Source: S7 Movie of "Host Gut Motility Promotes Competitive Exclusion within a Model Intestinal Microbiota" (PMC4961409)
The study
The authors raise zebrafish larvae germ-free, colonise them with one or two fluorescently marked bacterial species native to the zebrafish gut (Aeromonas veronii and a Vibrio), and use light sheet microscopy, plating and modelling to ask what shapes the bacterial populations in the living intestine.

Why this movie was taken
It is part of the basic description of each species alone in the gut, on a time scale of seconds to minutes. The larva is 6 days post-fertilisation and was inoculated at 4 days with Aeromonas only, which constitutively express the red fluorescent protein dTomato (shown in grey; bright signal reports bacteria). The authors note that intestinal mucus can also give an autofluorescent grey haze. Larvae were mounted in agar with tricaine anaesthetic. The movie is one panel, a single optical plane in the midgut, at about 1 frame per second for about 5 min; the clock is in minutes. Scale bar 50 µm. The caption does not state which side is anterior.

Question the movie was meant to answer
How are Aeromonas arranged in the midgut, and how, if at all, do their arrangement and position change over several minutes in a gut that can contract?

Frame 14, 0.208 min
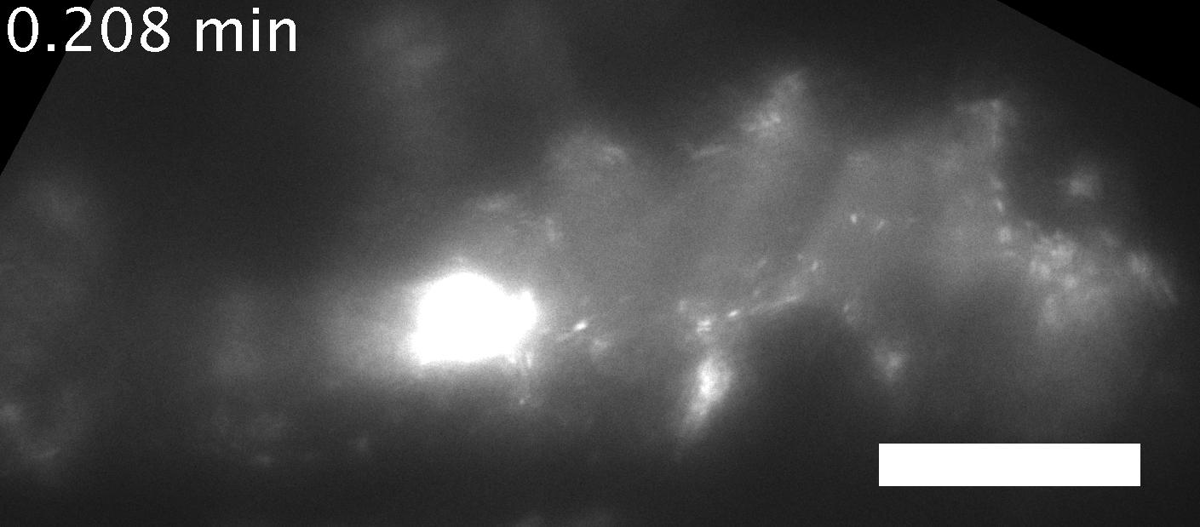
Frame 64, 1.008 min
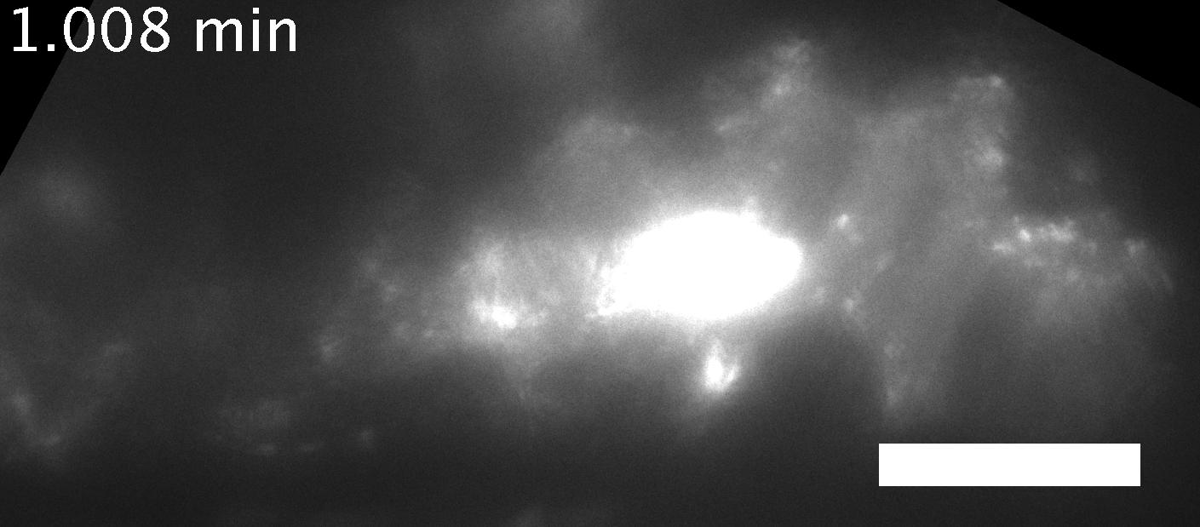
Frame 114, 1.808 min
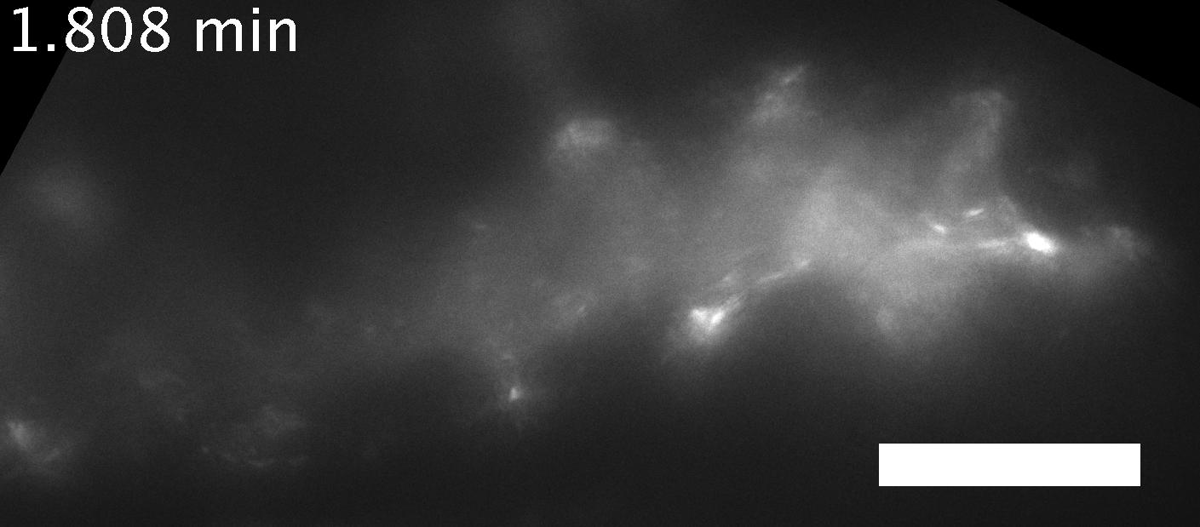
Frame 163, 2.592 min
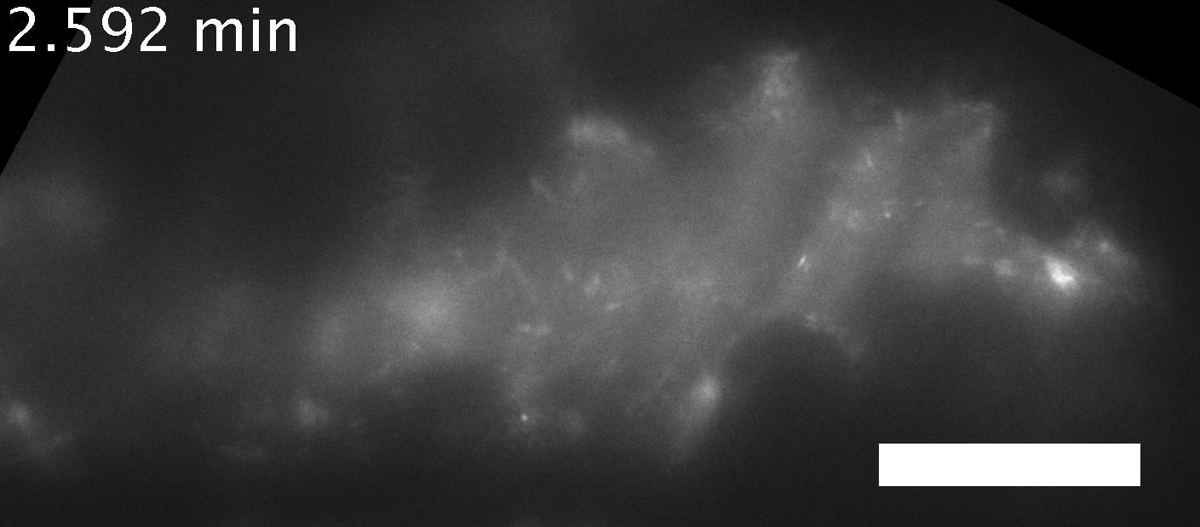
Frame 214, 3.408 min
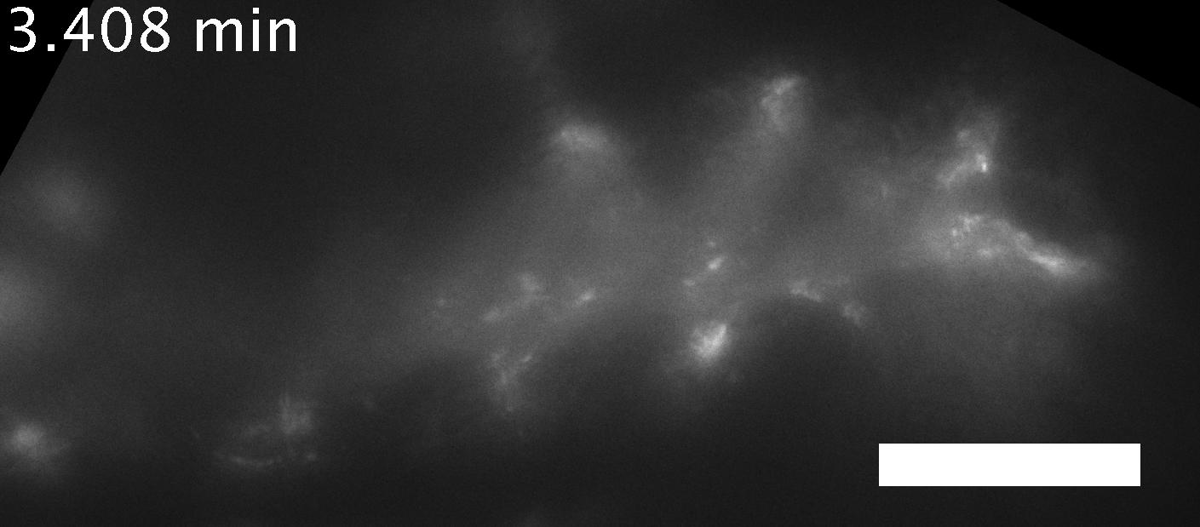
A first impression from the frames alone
Net direction of bacterial transport may depend on squeeze strength at a fixed rhythm. Seen: during weakening or weak squeezes (about 0.4-1.2, 2.6-3.3 and 4.2-4.8 min) the aggregate, lumps or glow creep from the narrow segment toward the wider lumen. During strong squeezes (about 1.4-2.0 and 3.4-4.0 min) masses also enter from the far end, are flattened, and leave the plane or back into the narrow segment. The period stays near 12 s throughout. Inference: below some amplitude each cycle may give a small rectified lumenward flow, and above it the lumen nearly closes and contents are driven the other way. One pacemaker could then both retain and clear bacteria by changing amplitude alone. The notes describe each phase but not this rule. With only two strong bouts, coincidence is possible.

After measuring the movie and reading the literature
Gut squeeze strength does not clearly set direction
In one zebrafish gut the squeezes keep a steady 12-second beat while their strength rises and falls, and bacteria are pushed one way and spring back, but it is not shown that stronger squeezes reverse the net direction of travel.

The tests that would settle this claim, volumes, inert beads and more fish, could not be run. What follows concerns one fish in one plane.

The gut beats steadily, about every 12 s, with a darkening peak near all 24 squeeze times. Strength rises and falls in two full bouts, perhaps with the tail of a third at the start. The first reader saw this correctly. Another fish, S3, shows one bout of five squeezes 12-14 frames apart, though outside it the beat is weak and uneven.

A dark wall front enters from the right and runs left; contents move left ahead of it, then spring back. For the bright aggregate this holds in 7 of 7 squeezes; later cycles were judged by eye.

The proposed rule is that weak squeezes carry bacteria one way and strong ones the other. Comparing rest phases across a squeeze, weak cycles go right in 8 of 12 (p 0.07) and strong ones left in 6 of 9 (median -5 px, about 1 um, p 0.43). Some versions of the regression favour the rule, with rho from -0.47 to -0.84. Others do not: darkening across all cycles gives -0.20, and a rest frame one or two earlier gives -0.14 and -0.10. Squeezes 25 and 38, strong by darkening, were followed by rightward shifts. A weaker rightward step under strong squeezes may be real; a reversal is not shown.

The weak-phase creep is also uneven. The aggregate's drift of about 15 um is real, but much of it falls in one cycle, and late in the movie the left blob stays put. I expected relaxation as squeezes weaken, but net shift did not follow change in amplitude, so the cause is open.

The strong-phase 'backward transport' is unsafe too. In 3 of 4 measured losses (squeezes 100, 113, 237) a mass disappears while brightness to its left also falls. Movement out of the plane is the likely reason, but it is inferred. In the fourth (frames 219-226) the mass does withdraw leftward.

The source paper shows this aggregate entering and leaving the field (Fig 4D) and writes that transport 'may depend non-linearly on contractile amplitude'. The hypothesis is therefore in print as a caveat. Its DIC period is near 25-30 s, unlike the 12 s here. Orientation is unstated, so neither direction can be called clearance. What remains new is a per-cycle description in one fish.

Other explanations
1. Amplitude sets net direction (first reader). FOR: signs agree in 14 of 21 cycles (8 of 12 weak, 6 of 9 strong). Front amplitude, r >= 0.7, n = 15: rho -0.69, p 0.005; wall-corrected at r >= 0.6: -0.47, p 0.03. Combined amplitude, r >= 0.7: -0.74, p 0.002; darkening in cycles from 7 on, n = 10: -0.84, p 0.002; rest frame one later: -0.55, p 0.01. AGAINST: r >= 0.6 raw -0.42, p 0.06; darkening in all cycles -0.20, p 0.38; rest frame 1 or 2 earlier -0.14 and -0.10, p > 0.5; strong cycles not different from zero; strong squeezes 25 and 38 (by darkening) were followed by +13 and +42 px. Many versions were tried without correction. A weaker rightward step with strong squeezes is more plausible than a reversal. Probability of a true reversal about 0.15.
2. Apparent strong-phase transport comes from depth shifts in one plane. FOR: 3 of 4 measured losses. AGAINST: 1 of 4, frames 219-226, withdraws along the gut; no volumes. About 0.5; compatible with the best account.
3. Sample drift. AGAINST: the crypt patch moves -11 to +17 px per cycle with no steady trend, though this is as large as many net shifts. About 0.05 for drift alone.
4. Several motor patterns rather than one pacemaker of variable strength. Untested. About 0.15.

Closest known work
Nearest paper opened, and the only one: PMC4961409 (source). Same movie; says contractions move aggregates and that transport may depend non-linearly on amplitude. Left as new: only a per-cycle description (steady beat, amplitude bouts, push and recoil) in one fish; the direction rule itself is not established.
Not opened, search openings only: PMC11708011 (Vibrio secretion system induces strong gut contractions in zebrafish); PMC7112236 (swimming resists expulsion); PMC8514234 (bacterial cluster size and susceptibility to transport); PMC9492717 (reciprocating intestinal flow in C. elegans); PMC3991651 (mixing by longitudinal contractions in rat duodenum); PMC4745475 (theory of peristaltic pumping of particle suspensions).
Memory only, a lead: waxing and waning of contractions at a fixed slow-wave beat is known in intestine; a check returned no paper showing it.

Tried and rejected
Upper-wall tip registration as amplitude: too noisy. Summed frame-to-frame matching: rejected for poor matches, though it recovered a synthetic -60, +5 px shift. Relaxation test (net shift on change in amplitude): no relation, against my own preferred cause of the creep. Circular-shift tests: as low or lower than observed in 0 to 5% of shifts for front and combined measures, 14 to 33% for darkening. S3 transport: saturated mass. No repeated frames; about 4% of the measured field saturated early, almost none later, in every-15th-frame samples.

